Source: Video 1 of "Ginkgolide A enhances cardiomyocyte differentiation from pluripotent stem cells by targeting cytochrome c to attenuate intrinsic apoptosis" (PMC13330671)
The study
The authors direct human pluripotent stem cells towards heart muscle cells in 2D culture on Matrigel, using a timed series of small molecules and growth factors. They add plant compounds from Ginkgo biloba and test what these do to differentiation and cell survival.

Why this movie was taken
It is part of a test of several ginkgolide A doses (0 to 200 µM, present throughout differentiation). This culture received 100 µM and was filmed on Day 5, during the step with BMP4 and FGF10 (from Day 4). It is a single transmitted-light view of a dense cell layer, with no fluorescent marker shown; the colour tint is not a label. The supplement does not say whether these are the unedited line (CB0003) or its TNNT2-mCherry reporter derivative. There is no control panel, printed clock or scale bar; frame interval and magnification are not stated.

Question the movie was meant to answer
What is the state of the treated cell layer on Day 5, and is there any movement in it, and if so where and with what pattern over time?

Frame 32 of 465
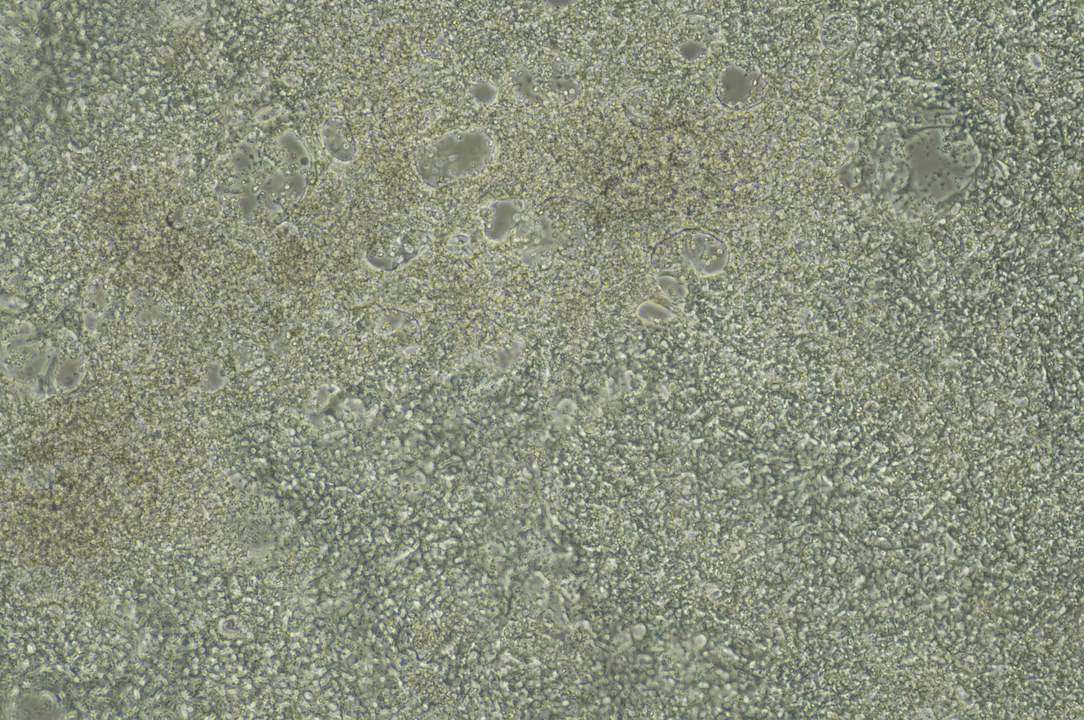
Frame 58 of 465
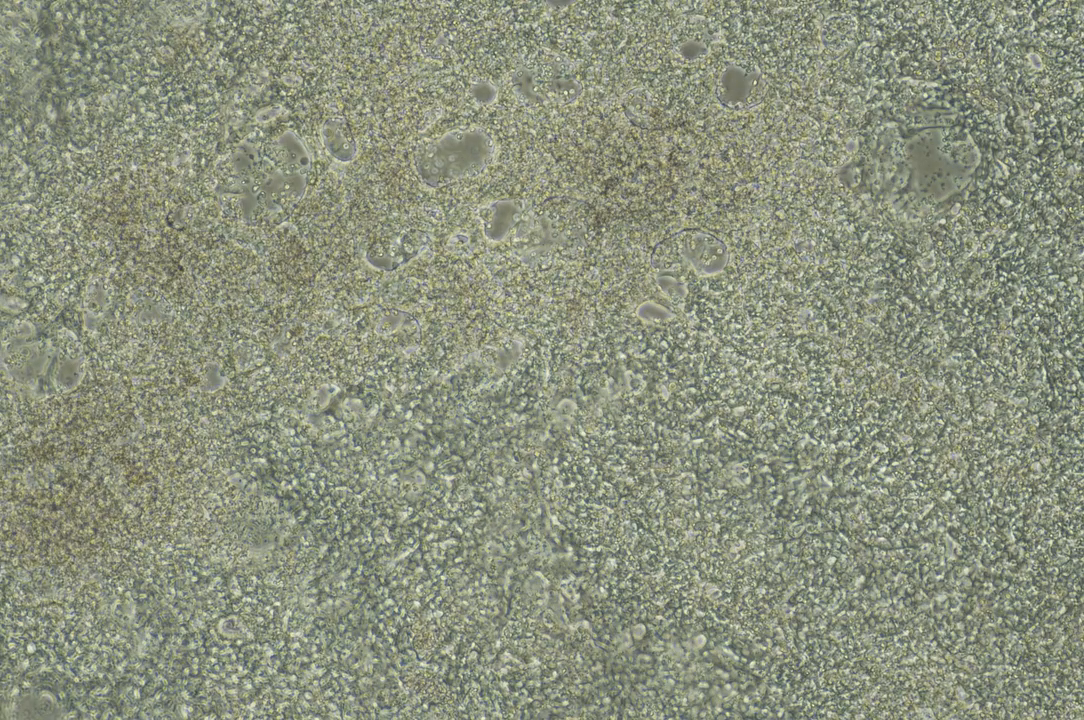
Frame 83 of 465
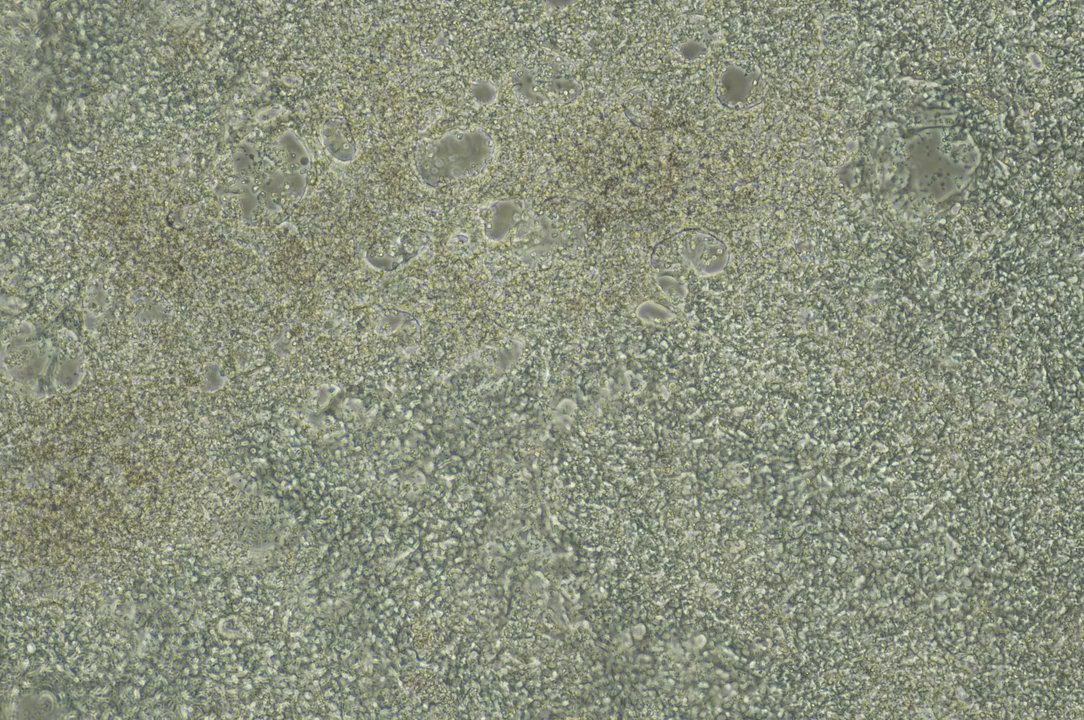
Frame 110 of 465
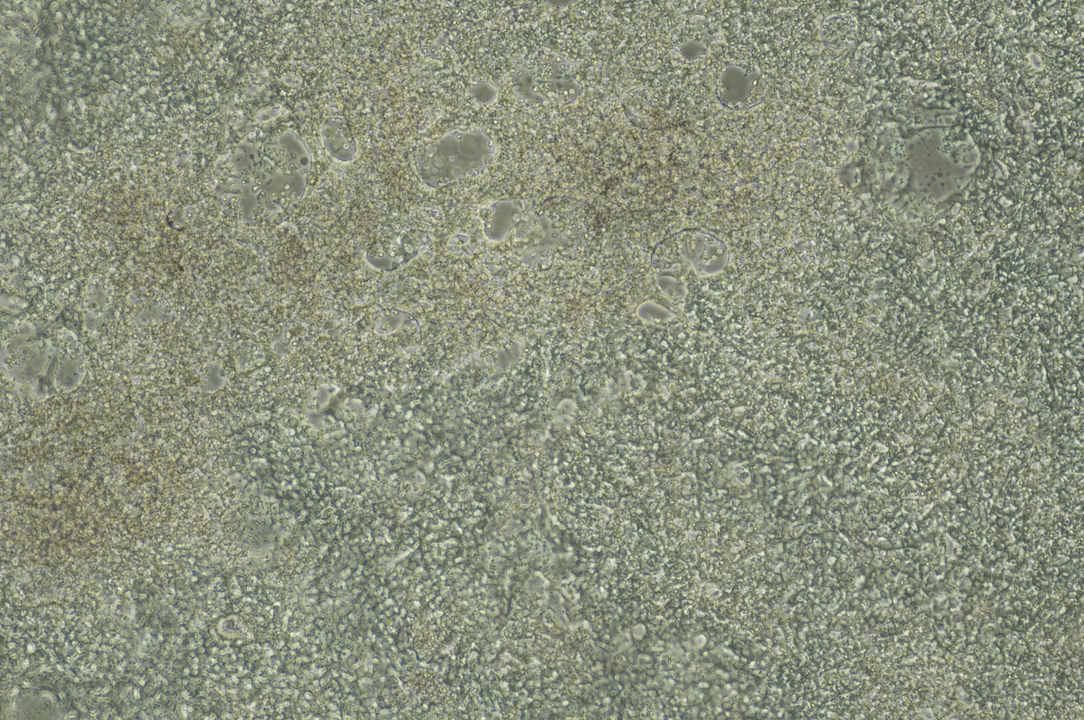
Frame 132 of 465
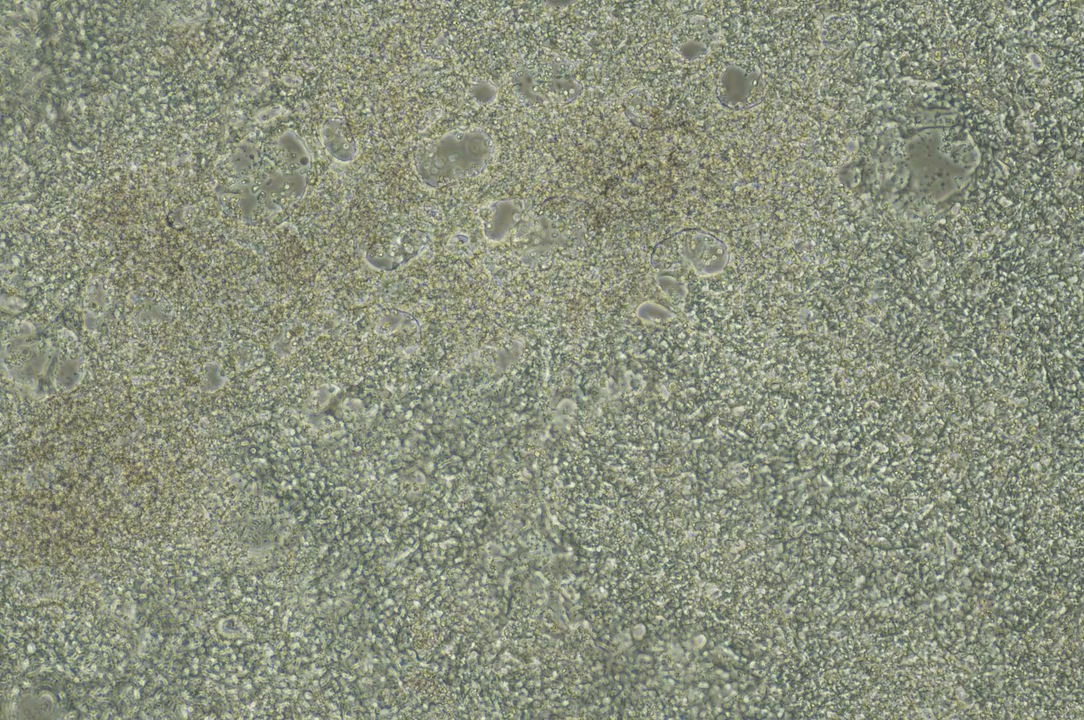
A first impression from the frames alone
Separate contractile foci keep one rate and a fixed order across tissue that hardly moves. The motion record behind the notes shows the flank leading each complete beat, border centres following about four frames later and the deepest coarse patch about six frames later, over 15 beats. Uncoupled oscillators would be expected to slip in phase. The inference is that nearly still cells between the foci pass on excitation before, or without, contracting themselves. Calcium transients crossing tissue that does not yet contract are known from the early mouse heart (PMC5059139). A delay of about a fifth of a cycle suggests slow or winding conduction, but mechanical coupling through the sheet is also possible. The movement is too small to see in the still contact sheets.

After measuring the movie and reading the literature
A contraction wave crosses an early heart-cell sheet
In one film of a five-day-old sheet of human cells becoming heart muscle, movements too small to see by eye share one rhythm, and in all 14 measurable beats the upper right moved first, then the middle, then the bottom; this looks more like one travelling wave than separate centres, but what carries it was not tested.

What carries the beat across this sheet is untested: there is no calcium, voltage, blocker, cut or untreated movie, and I did not fit a passive-pull model. What follows concerns 14 beats in one field.

The culture does beat, with movements of a few hundredths of a pixel and at most 0.2 px, once every 29.7 frames. Eight of eight regions share this rate. The reader's order is right. The flank beside the large upper-right space moved before the border of compact and coarse cells, and that border before the bottom coarse patch, in 14 of 14 beats, using a speed measure free of direction sign and separate windows for each beat. Average lags are 3.2 and 6.3 frames. The order is not complete: right middle against border, and bottom against far left, are unresolved, and the far left preceded the flank once. Video compression is an unlikely cause: synthetic synchronous motion, encoded to a similar share of frozen blocks, gave false differences of half a frame, although the match is approximate and an imposed lag wrapped at the far left.

Separate foci over still tissue is too sharp a picture. Lag rises with distance from the flank over 239 strong blocks (rho 0.65; 0.56 without the flank), though distance explains only 38% of the variance and the trend is uneven far away. Some quiet tissue moves in step with its surroundings: 110 of 199 weak blocks agree within 3 frames with strong blocks nearby, against 67-90 at control frequencies. In the weakest blocks the excess is slight. One conducted wave through an unevenly contractile sheet is my preferred reading, about 70%. Contraction keeps its width while being delayed, which favours it. Relaxation is delayed less than contraction (5.0 against 8.5 frames), which counts against a pure travelling delay and leaves room for mechanical coupling. Excitation passing through cells that do not contract is possible, not shown.

The 150 µM movie also has one rhythm and repeatable timing (rho 0.81) but no simple gradient. Nothing can be credited to ginkgolide A.

The paper reports Day 5 rhythmic beating; a text search and Figs 1-6 show no propagation or timing. Fig S1C could not be displayed. The nearest known result is stable pacemaker-led propagation in older human sheets (PMC5339708); same-rate foci with calcium crossing quiet tissue are known in the mouse (PMC5059139). What is left as new is the early stage, in one culture: a sound but ordinary result.

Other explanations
1. Excitation crossing truly non-contracting cells (the reader's reading), about 15-20%, may coexist with the wave. FOR: known in mouse crescent and over fibroblast bridges; many of the weakest blocks have no demonstrable motion phase. AGAINST: others move in local phase; that motion may be passive, so not excluded.
2. Mechanical entrainment or pull, about 15% as main cause. FOR: relaxation is more nearly simultaneous than contraction. AGAINST: contraction pulse not visibly broadened with delay (smoothing would hide small changes), lag not tied to amplitude. The decisive passive model was not run.
3. Unequal excitation-contraction delays over near-uniform excitation (reported to occur), about 10%. FOR: R2 0.38, patchy second movie. AGAINST: distance trend far above shuffles.
4. Independent equal-rate oscillators, under 3%. AGAINST: no clear slip in 14 beats. Jitter correlations (-0.52 to 0.55) are at noise and decide nothing.
5. Codec, drift, vibration, under 3%. AGAINST; the codec match is approximate.

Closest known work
NEAREST: PMC5339708 (opened): human ES-derived cardiomyocyte monolayers on electrode arrays; stable pacemaker source and consistent propagation map over 20 min; 35 mm/s at day 18 to 120 mm/s at day 28. Same: one source and fixed order in a human sheet. Differs: electrical and older. Left as new: contraction order on Day 5, at first beating, in one treated culture.
PMC7511828 (opened): motion vectors plus field potentials in hiPSC-CM sheets; contraction starts at several sites and need not follow electrical order. Same: label-free motion order. Differs: mature sheets.
PMC5059139 (opened): same-rate discrete foci and calcium transients crossing non-contractile tissue in mouse crescent; calcium waves in day 7-8 mouse ES cultures. Same: the reader's idea. Differs: mouse, calcium imaged.
PMC9299844 (opened): uneven multiphasic motion on rigid surfaces despite uniform action potentials.
PMC3123623 (opened): fibroblast bridges slow propagation.

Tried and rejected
Frame differencing and mean brightness show codec refresh, not beats. Waveform sign was unreliable, so sign-free phase was used. Jitter as coupling test: at noise. First synthetic encodes over-compressed. Plane wave fits moderately, R2 0.48. Per-beat timing attempt in movie 2 was clipped at window edges and is not used. Checks ended in script errors; rerun in 12 and 38. Fig S1C could not be opened. Passive-displacement model and untreated control: not run or not available. No mm/s speed: frame rate and scale unstated. Full six-region sequence: rejected, only three ranks are secure.

